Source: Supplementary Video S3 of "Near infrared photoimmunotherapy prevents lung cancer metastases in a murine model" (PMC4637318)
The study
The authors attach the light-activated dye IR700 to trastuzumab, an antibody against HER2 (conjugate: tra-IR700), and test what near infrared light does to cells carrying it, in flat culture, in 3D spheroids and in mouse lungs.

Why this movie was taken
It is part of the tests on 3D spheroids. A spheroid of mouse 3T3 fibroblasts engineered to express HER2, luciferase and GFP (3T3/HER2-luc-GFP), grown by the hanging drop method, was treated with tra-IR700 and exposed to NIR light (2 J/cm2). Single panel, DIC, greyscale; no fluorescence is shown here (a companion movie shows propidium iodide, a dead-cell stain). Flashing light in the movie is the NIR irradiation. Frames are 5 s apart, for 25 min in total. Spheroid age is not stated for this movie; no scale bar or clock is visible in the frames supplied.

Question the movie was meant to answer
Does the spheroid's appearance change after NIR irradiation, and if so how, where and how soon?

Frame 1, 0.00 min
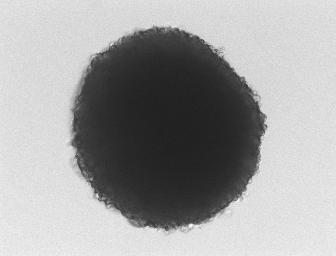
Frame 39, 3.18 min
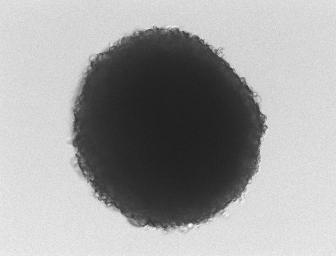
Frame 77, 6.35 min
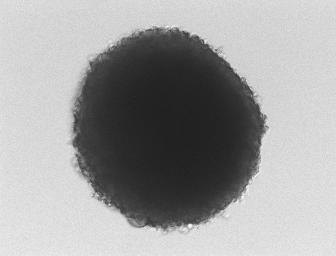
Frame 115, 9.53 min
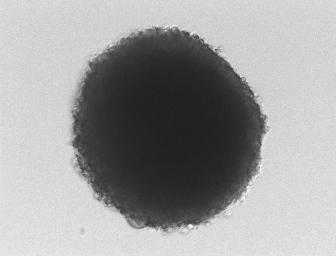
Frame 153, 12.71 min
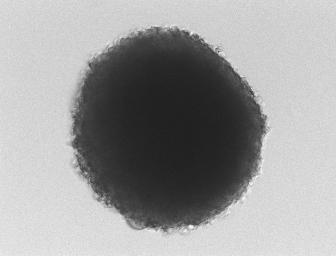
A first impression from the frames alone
Peripheral cells clear before the spheroid swells, while the outline is slightly drawing in. Seen: the sub-surface band transmits more light within about a minute of the flash and clears fastest in the first ten minutes. In the notes' measurements the outline draws in by about 0.6% in diameter until about 4 min, and only then moves outward. Established: water influx dilutes cytoplasm and lowers scattering, but it also adds volume. Inference: if influx caused the first clearing, volume should rise with it. The order leaves room for a separate early step, such as loss of protein or other scattering material through membranes, swelling of cells into the spaces between them (which would also match refractive index), or a brief cortical contraction. A soft edge that becomes more transparent could mimic the drawing-in.

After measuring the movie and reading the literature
Spheroid shrinks slightly before clearing; light trigger unproven
One light-treated cell ball shrinks by about 0.4% in radius before it swells, but 39 of 48 rim patches were already moving inward in the single interval before the light, and most of the rim truly clears only from about a minute into the movie, so a separate light-triggered early step is not shown.

The tests that would decide this, spheroids without light or without conjugate and a long pre-flash baseline, do not exist in the paper's files. What follows concerns one spheroid.

NIR-PIT injures the membranes of conjugate-coated cells, which in a spheroid are the outer layers. The first reader saw the rim clear while the outline drew in and asked whether a step separate from water influx comes first.

The drawing-in is real. Diameter falls at all ten thresholds, and 48 of 48 tracked rim patches lie inward of their start through about frame 32. The radius reaches -0.44% near 2.8 min and recovers its starting value near 9.6 min. In net size, therefore, much clearing precedes swelling.

Light as the trigger is not established. In the single interval before the flash, 39 of 48 patches already move inward, a count that none of 270 later steps reaches. A synthetic shift of this size is recovered correctly. Against my reading, the speed rises from 0.022 to 0.034 px per frame across the flash, 2.6 sd of frame noise, so light may have accelerated the motion. A simple exponential relaxation also fails to predict the pre-flash step.

The early clearing is mostly apparent. Following the moving rim, the average 3-8 px band stays flat to about frame 13 and then rises steadily; a dark edge sliding inward had been counted as brightening. Octants differ: the lower right is already slightly brighter in frames 5-7, four of eight exceed 2 x10^-3 by frames 14-16, and all eight exceed 6 x10^-3 by frames 31-36. Left and top are among the late ones, contrary to the first description. Deeper bands creep up slightly from the start.

In a different spheroid, PI signal rises at about frame 16-21, close to the clearing onset here, though its irradiation ended later. Its outline cannot test the contraction: two tracking methods disagree. The single cell in S1 does not shrink.

My preferred account, about 55%, is a contraction already running from handling or environment, overtaken by membrane leakage, dilution and swelling. These causes are inferred. On this account influx-driven clearing need not coincide with net growth. Solute-efflux shrinkage, seen in electroporated red cells, remains a serious rival.

The paper says the spheroid 'immediately expanded'; Figure 2B shows a PI-positive, more translucent rim later. Single-cell phase imaging reports swelling. What remains is that net expansion is not immediate in this movie. 'Artefact' labels the claimed light-triggered prelude, not the measured motion.

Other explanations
A. Light-triggered or light-accelerated shrinkage (solute efflux or contraction) before swelling: about 27%. For: 2.6 sd speed-up across the flash, 47 of 48 patches inward over frames 2-5; light exposure before frame 1 is not excluded. Against: 39 of 48 patches already inward before the flash; the one 2D cell does not shrink. Untested: no dark control, myosin inhibitor or osmotic test.
B. Focus or stage settling: about 10%. For: starts with the recording; small rotation and translation accompany it. Against: Laplacian sharpness changes less than 2% over frames 1-41, texture correlation stays high; outer and inner rim contract alike.
C. Soft edge becoming transparent, as cause of the drawing-in: less than 3%. Against: texture moves and high thresholds shrink. The reverse matters: inward motion mimics early clearing.
D. Lamp drift: less than 2% after normalisation.
E. Cells swelling into intercellular spaces without outline growth: cannot be tested here; it may contribute to the later clearing.

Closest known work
Nearest, opened: PMC5732807 (passages): 3T3/Her cells after NIR-PIT swell by up to 30% in volume and rupture at a mean of 155 s (48 s exposure). Same treatment and time scale; single cells, only volume increase in the passages read. What is left as new here: a sub-percent shrink-then-swell of one whole spheroid and its clearing time course, with light dependence of the shrinkage unproven.
PMC4637318 (source, opened): same movie; expansion and PI rim, no shrinkage or kinetics found.
PMC10097772 (passages): electroporated red cells shrink transiently by solute efflux, swell, then lose refractility; same order, different cell and insult.
PMC8269338 (passages): minibody-IR700 on monolayers and spheroids; swelling within minutes in monolayer, no early spheroid time course.
PMC10288265 (passages): photodynamic permeabilisation with K+ and ATP leakage; no outline measurement.

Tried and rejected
Threshold artefact, lamp drift and blur as causes of the drawing-in: rejected or unlikely. Single-exponential relaxation: does not predict the pre-flash step. S4 laser frames 5-9: registration inconsistent (-0.18 to +0.06 px), unusable. S4 PI texture drawing-in: not reproduced by spot tracking. S1 as a repeat: no shrinkage. Uniform onset of clearing: rejected, octants differ. My first estimate of the flash speed-up (about 1.6 sd) was too low; the direct test gives 2.6 sd. Searches found no NIR-PIT shrink-then-swell or spheroid transparency kinetics.

